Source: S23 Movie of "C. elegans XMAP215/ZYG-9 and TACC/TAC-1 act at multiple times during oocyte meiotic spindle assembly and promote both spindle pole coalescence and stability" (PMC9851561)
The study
The authors use fast-acting temperature-sensitive alleles of zyg-9 (XMAP215) and tac-1 (TACC), two regulators of microtubule stability. They shift live oocytes between 15°C (permissive) and 26°C (restrictive) at chosen stages to test when the proteins are needed in oocyte division, which lacks centrosomes.

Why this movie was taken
It shows one tac-1(or455ts) oocyte, filmed in utero in a whole worm and upshifted to 26°C at metaphase of meiosis I. It runs from the upshift to the end of meiosis I. The caption gives GFP::ASPM-1 (spindle poles; apparently cyan) and mCherry::H2B (chromosomes; apparently magenta). The orange sphere is an added graphic indicating the upshift. Spinning disk confocal, rendered in 3D in Imaris; part of the movie is a rotation of the view, not movement of the sample. Z-stacks were taken every 10 s, but rotation frames may not advance time. No clock is visible. Scale bar 1 µm.

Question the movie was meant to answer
How is the spindle oriented, and what happens to it and the chromosomes, after the upshift?

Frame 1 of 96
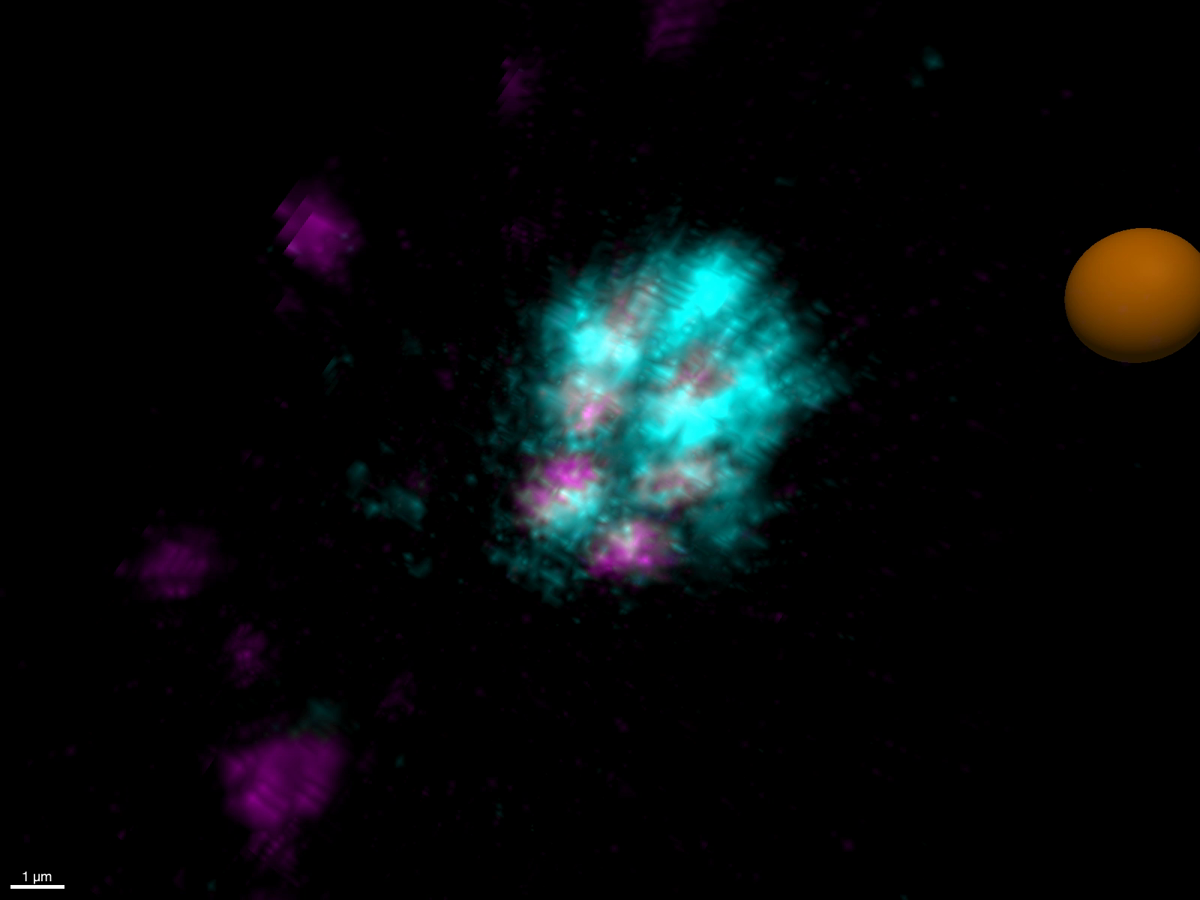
This is a *C. elegans* oocyte in meiosis I, which must pair down its chromosomes on a spindle built without centrosomes. In wild-type oocytes, microtubules assemble around six bivalents, motors and bundling proteins gather their ends into two poles, and the bivalents align between them. At anaphase homologs separate, and one set is discarded into a polar body at the cortex. GFP::ASPM-1 reports where microtubule minus ends are gathered, and mCherry::H2B reports the chromosomes. TAC-1 partners with ZYG-9, an XMAP215-family regulator of microtubule stability. Inactivating TAC-1 at metaphase, after assembly, asks whether an already built spindle still needs it to keep its poles and orientation.

At the upshift, the oocyte has a compact spindle roughly 6-7 µm across, with about five or six H2B masses, probably bivalents, embedded in or bordering ASPM-1. ASPM-1 is concentrated in several bright patches within a broader haze rather than in two obvious caps. That could reflect looking obliquely or partly end-on through a bipolar spindle, so this view alone cannot settle polarity or orientation. No homolog separation is evident, consistent with metaphase. The dimmer H2B bodies outside are probably sperm or neighbouring nuclei, not chromosomes lost from the spindle.

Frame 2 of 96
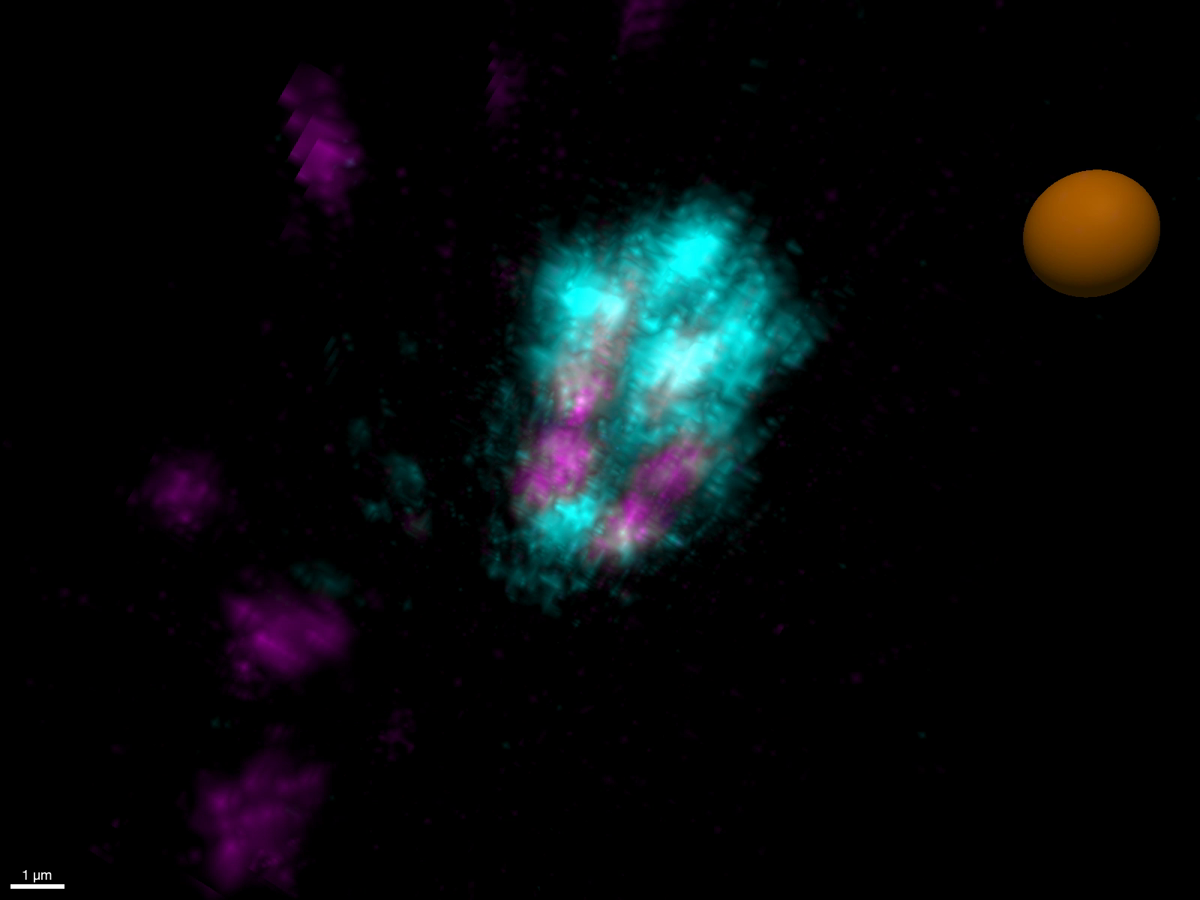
The spindle probably has not changed here; we are seeing the same metaphase structure from a new angle. The surrounding H2B bodies shift by different amounts, together with the graphic sphere, as expected if the view is rotating. That parallax also places these bodies at different depths from the spindle, supporting the earlier reading that they are not chromosomes lost from it.

From this angle, the bivalents overlap into two roughly parallel files, lying mostly toward one side of the spindle. Most ASPM-1 lies on the other side in several bright patches, with a smaller patch beyond the chromosomes. This may be the first hint of two opposed minus-end regions flanking the chromosomes, but overlap in projection could create the same asymmetry, so polarity and orientation remain open. The apparent merging of H2B masses is probably overlap too, and nothing here can yet be attributed to loss of TAC-1.

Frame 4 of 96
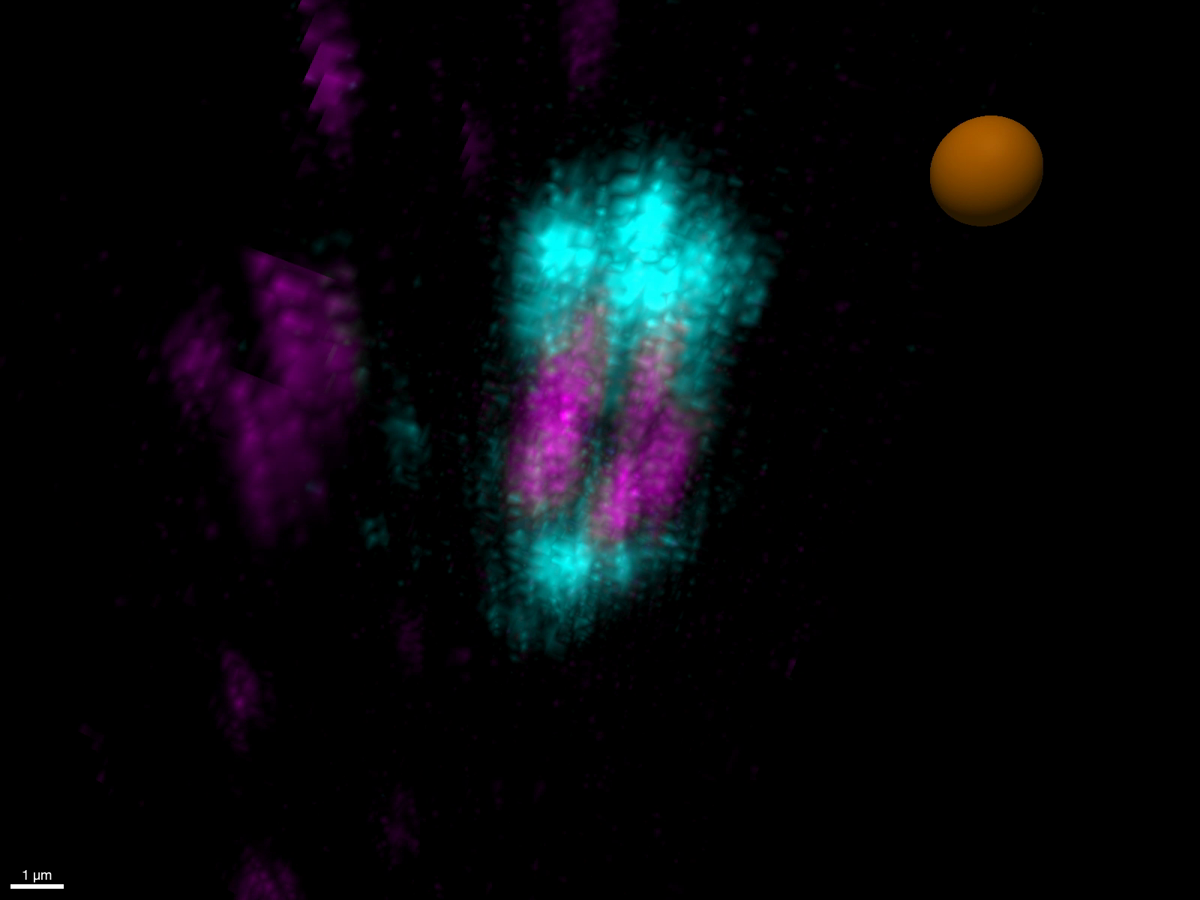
The metaphase spindle now reads as bipolar: its bivalents sit between two ASPM-1-rich regions, where minus ends are gathered. The spindle and the surrounding H2B bodies still shift together as the view turns, so this is a side view of an existing structure, not poles forming after the upshift. It strengthens the hint of two opposed poles, and the bivalents' earlier one-sided position was mostly projection. The patchy first view was probably close to end-on, with the spindle axis running largely into the imaging depth; its orientation to the cortex remains unknown.

The two files of bivalents lie along the pole-to-pole axis with a gap between them, as expected before homologs separate, although poor depth resolution probably exaggerates their length. One pole is broad, with two or more bright foci, and the other is smaller and dimmer. That could mean uneven minus-end focusing, but signal loss with depth could do the same, so it is not yet evidence of TAC-1 loss.

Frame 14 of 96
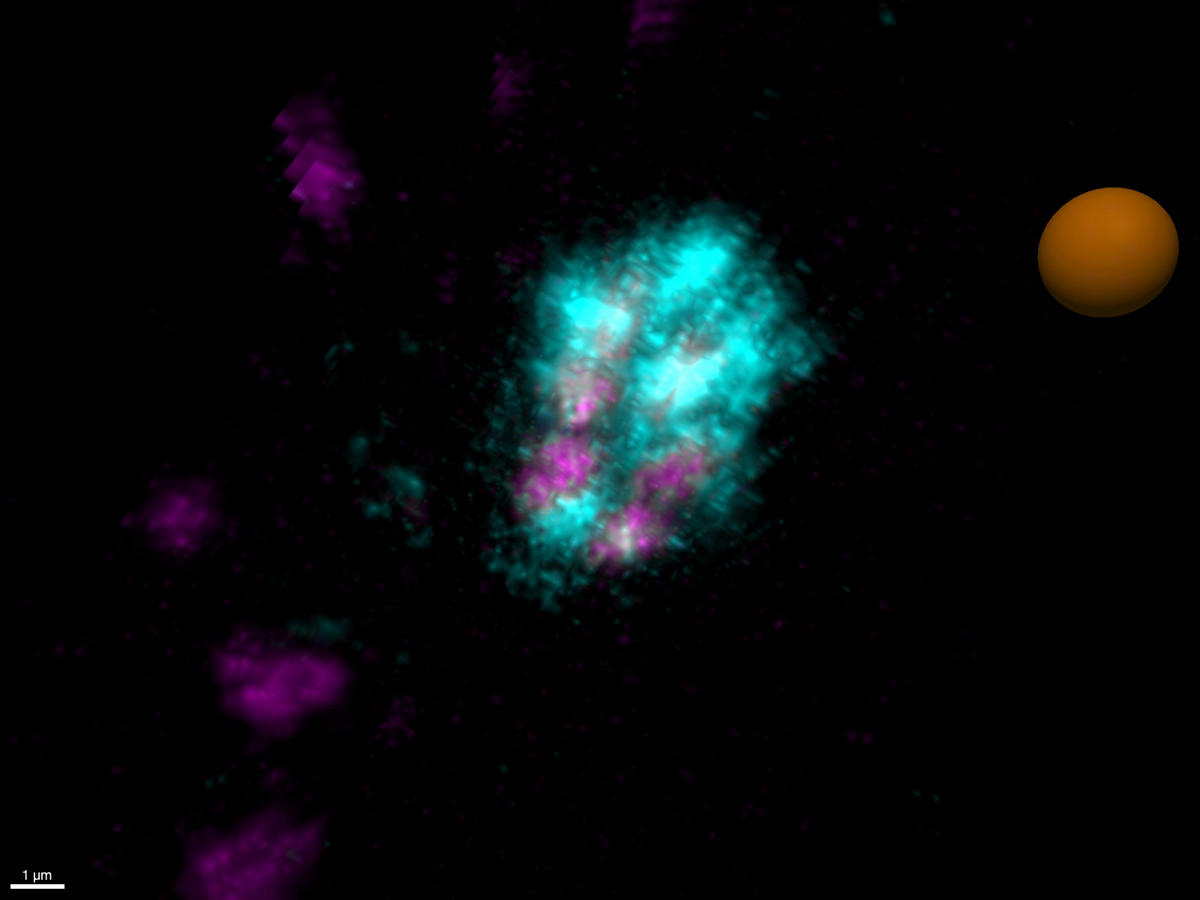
The spindle has not visibly changed. The view turns to a full side-on angle and back through nearly the same appearances, with the surrounding H2B bodies retracing their shifts, so this is probably still the metaphase structure at or near the upshift. A real collapse of the poles would not undo itself this way.

The side view makes bipolarity much firmer: the bivalents form one band, its two files nearly level with each other, between two ASPM-1-rich poles. This fits chromosomes that have already aligned midway, with pulling and pushing forces balanced and homologs still joined. One pole is broad with side-by-side foci and the other tapers, so their minus ends may be gathered unequally, though the dimmer signal could also reflect depth.

The return to overlapping ASPM-1 patches and bivalents confirms that the spindle axis runs largely into the imaging depth. Without a cortex marker, its angle to the oocyte surface remains unknown.

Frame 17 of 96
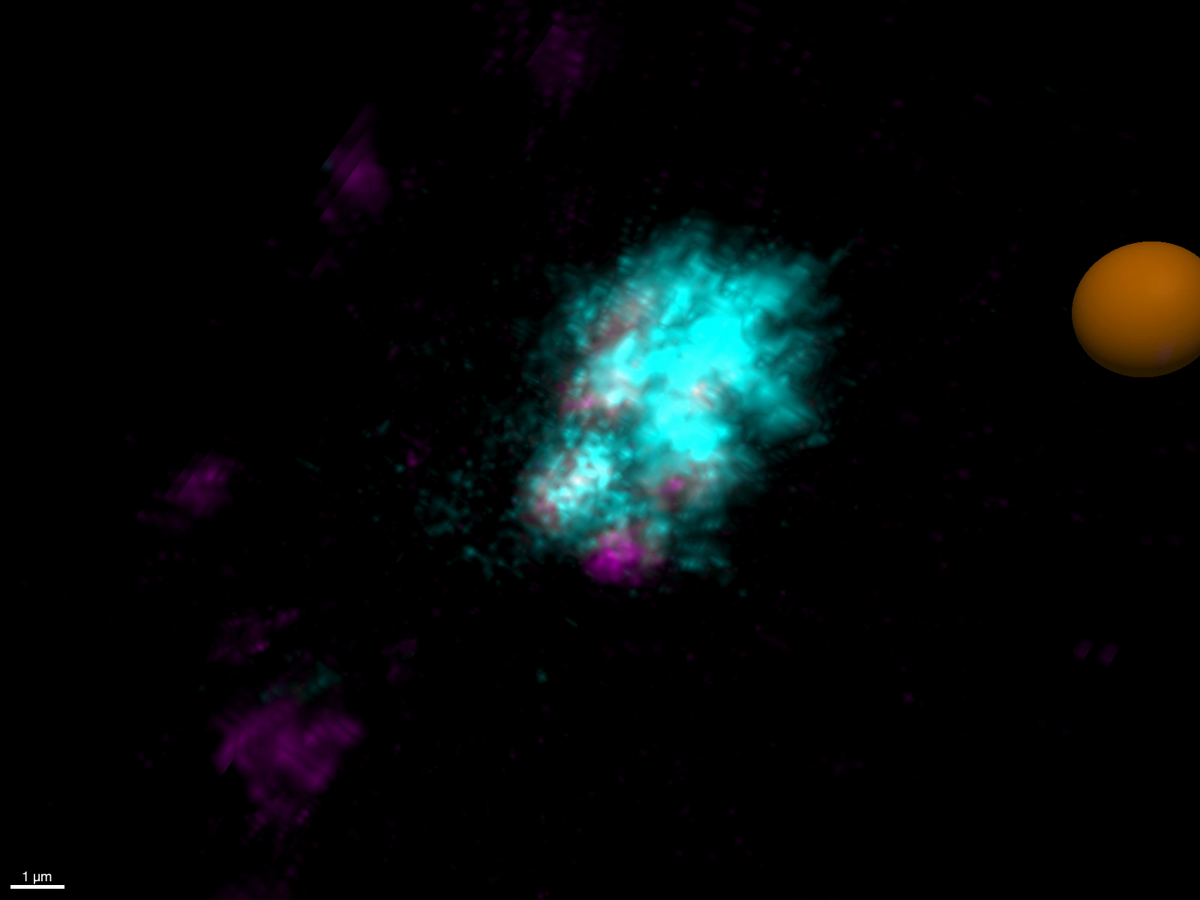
The spindle is probably now being followed in time, and its minus-end regions appear to be rearranging while homologs stay together. The graphic sphere stays almost still while the surrounding H2B bodies shift, so the last steps look more like successive time points with sample drift than a turning view.

ASPM-1 passes from several separate patches to a broad, nearly continuous mass over much of the chromosome array, with a smaller patch over a bivalent at the opposite end. Minus ends may be drifting closer together or spreading from poorly held foci, as might happen if losing TAC-1 weakened microtubule stability. However, a tilt of the spindle as the sample moved could stack separate foci in depth, so pole collapse is not established.

The bivalents still occupy much the same arrangement, with no directed separation of homologs, which fits continuing metaphase. Their H2B dims along with that of the bodies outside, arguing against chromosome loss.

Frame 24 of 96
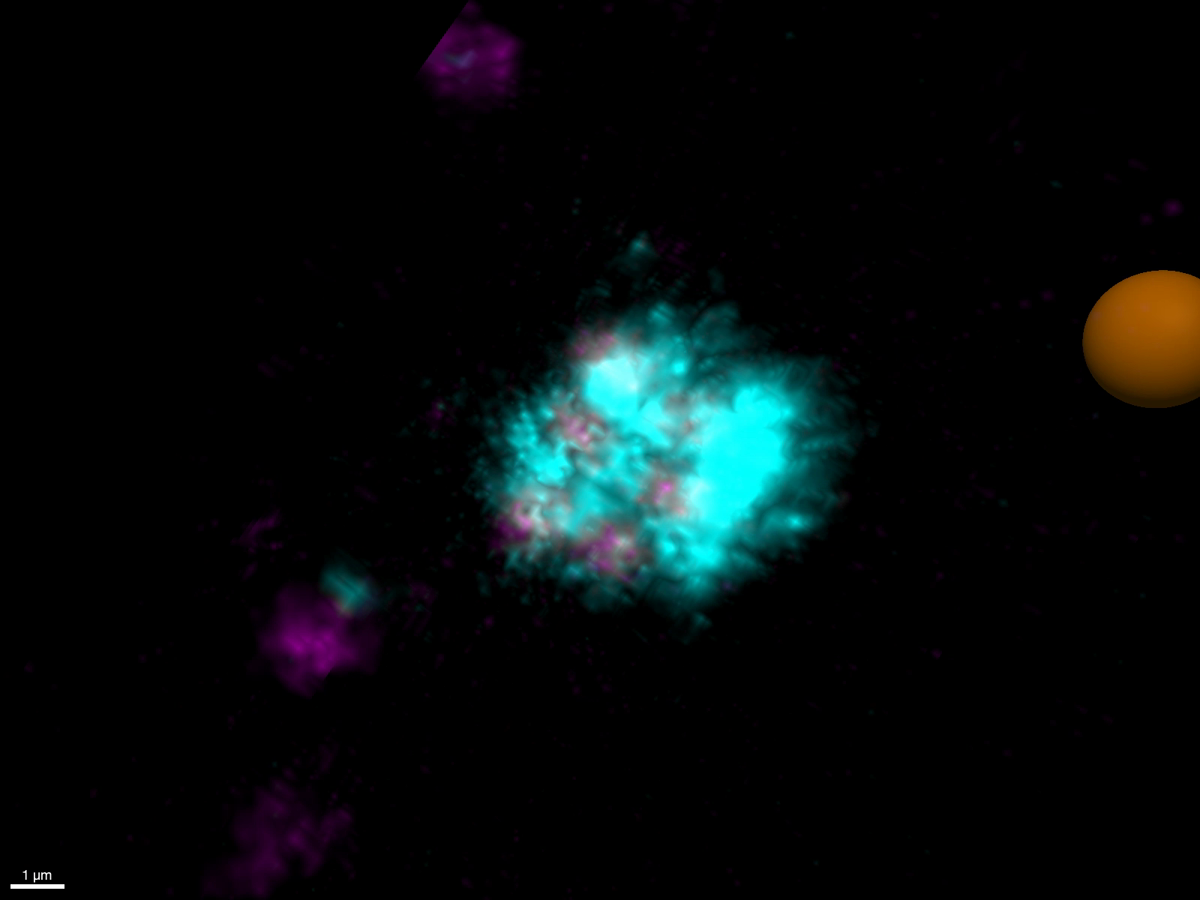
The spindle's minus-end regions are still moving relative to the chromosomes, while the homologs stay together. ASPM-1 first concentrates into one large mass over the upper bivalents, then in the last two frames opens into a dominant mass beside the chromosomes and a separate bright focus over an upper bivalent, with fine speckles between. This weakens the earlier suggestion of progressive pole collapse.

About six H2B masses now lie in a loose ring, close to the expected six bivalents. A ring suggests a nearly end-on view of the metaphase plate, with the larger pole shifted to one side. The spindle may be tilting, sliding this pole off bivalents it had covered. Alternatively, the pole may be splitting, as could happen if losing TAC-1 destabilised the microtubules that hold minus ends together. The surrounding nuclei also shift, so motion of the sample could contribute, and two frames cannot separate these possibilities.

The bivalents show no directed separation, so anaphase has not visibly begun.

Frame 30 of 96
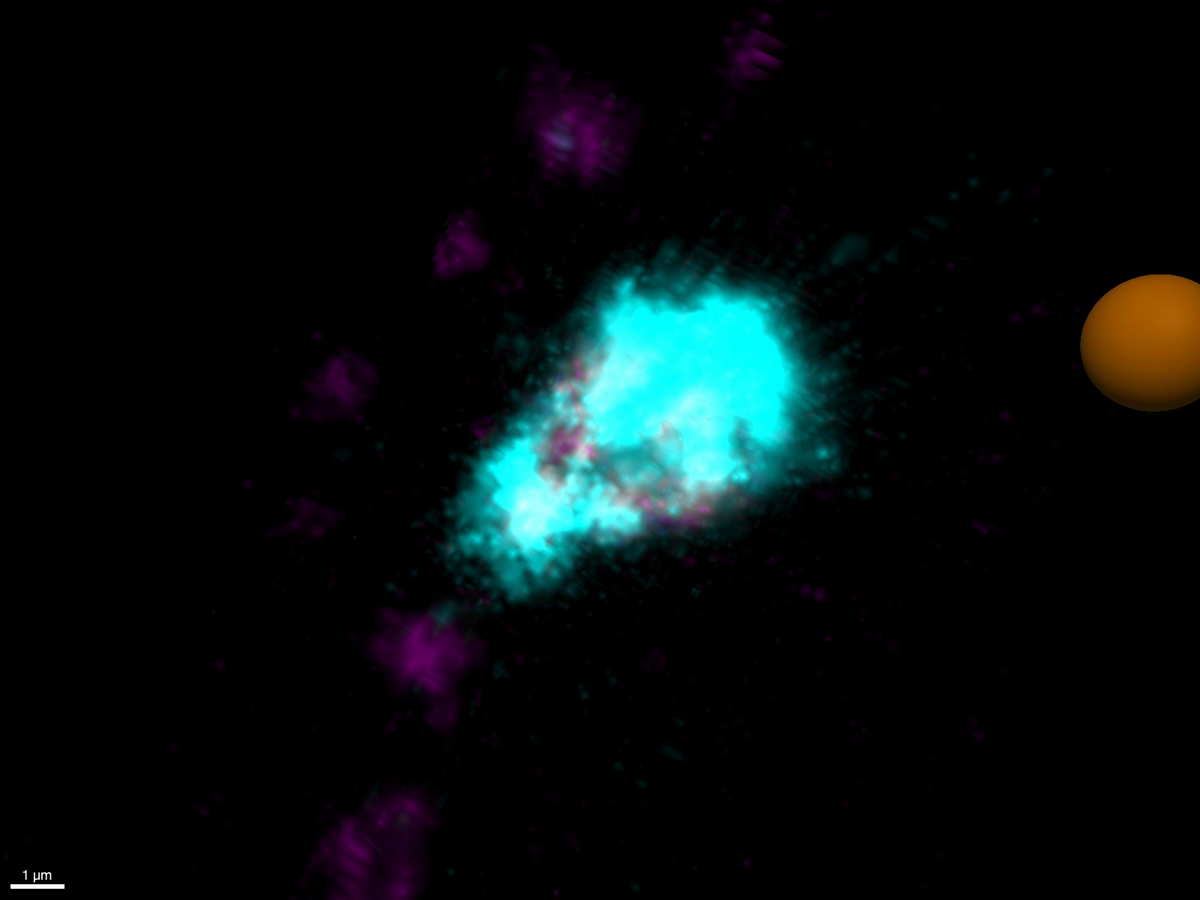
The spindle now shows two ASPM-1-rich ends again, probably because it has swung from nearly end-on to an oblique view. Its separate foci first overlap or merge into one broad mass over the ring of bivalents. The minus-end signal then resolves into a large, bright mass and a smaller one, with H2B in the notch between them and along one flank of the spindle. The focus that had separated earlier did not persist as a third pole, which weakens the idea of lasting pole splitting.

The surrounding nuclei shift together by about 2 µm relative to the spindle while the graphic sphere stays still, so the oocyte may be rolling or sliding within the uterus. The spindle could also be turning inside the oocyte, as wild-type spindles do before anaphase, but without a cortex marker this is unresolved.

The unequal poles could reflect uneven gathering of minus ends after TAC-1 loss, or simply overlap and depth. The bivalents are partly hidden by ASPM-1, but no two homolog sets are moving apart.

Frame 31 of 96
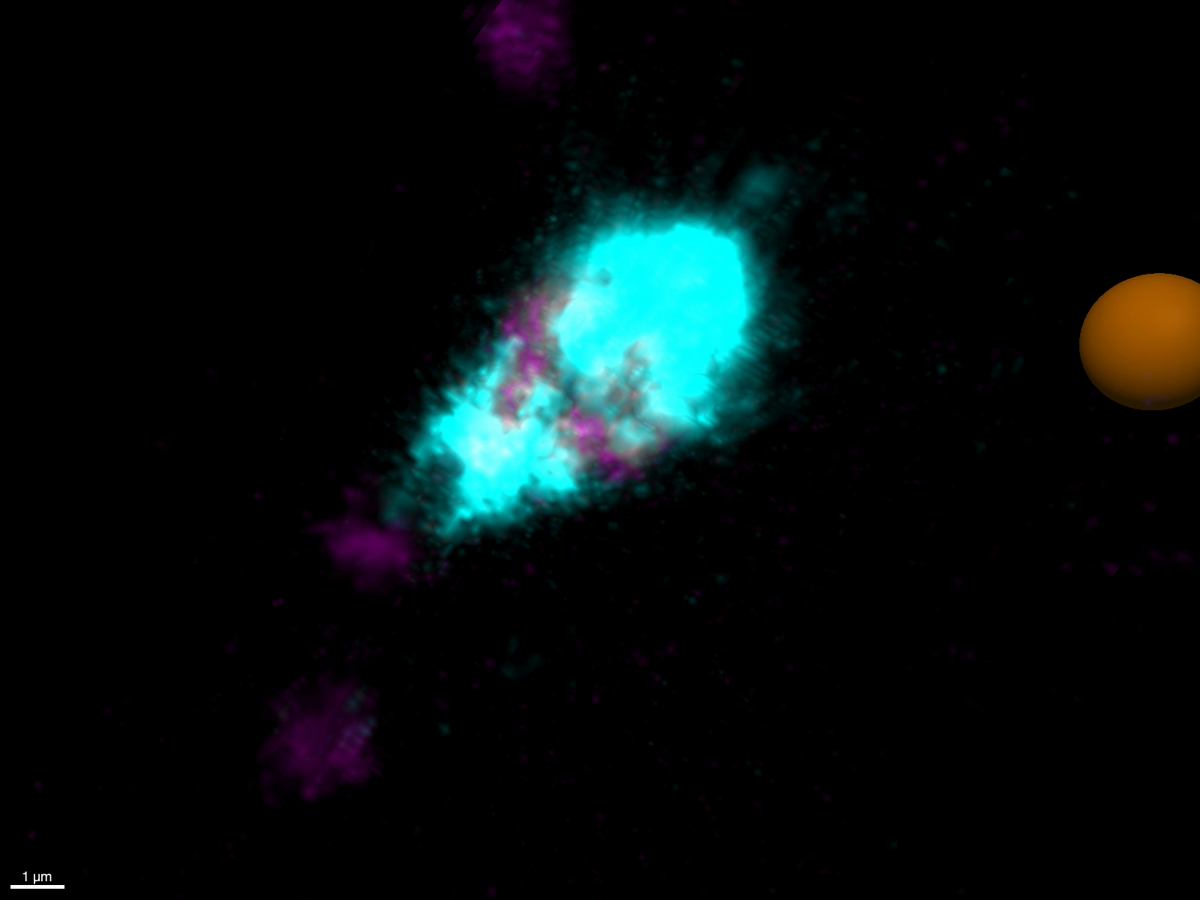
The spindle remains bipolar, with its bivalents held together between two ASPM-1-rich poles. H2B looks like a band across the axis only where ASPM-1 leaves it uncovered: the chromosomes themselves spread about 4 µm along the projected axis and about 3.5 µm across it, in two files that run beneath the edges of both poles. A metaphase plate tilted into depth would look like this, so the spindle has probably turned only partway out of its end-on view. Two well-separated poles argue against their having collapsed together since the upshift.

The larger pole now looks more compact, and there is less ASPM-1 covering the chromosomes. Minus ends could be gathering more tightly, but a small further tilt would also uncover the plate. The poles remain unequal, though the signal is too saturated in the larger one to compare ASPM-1 amounts.

The spindle and neighbouring nuclei shift in the same direction by roughly 1-2 µm, so most of this movement is probably the oocyte or worm moving. Spindle length hardly changes and no two homolog sets separate toward the poles, so anaphase is still not evident.

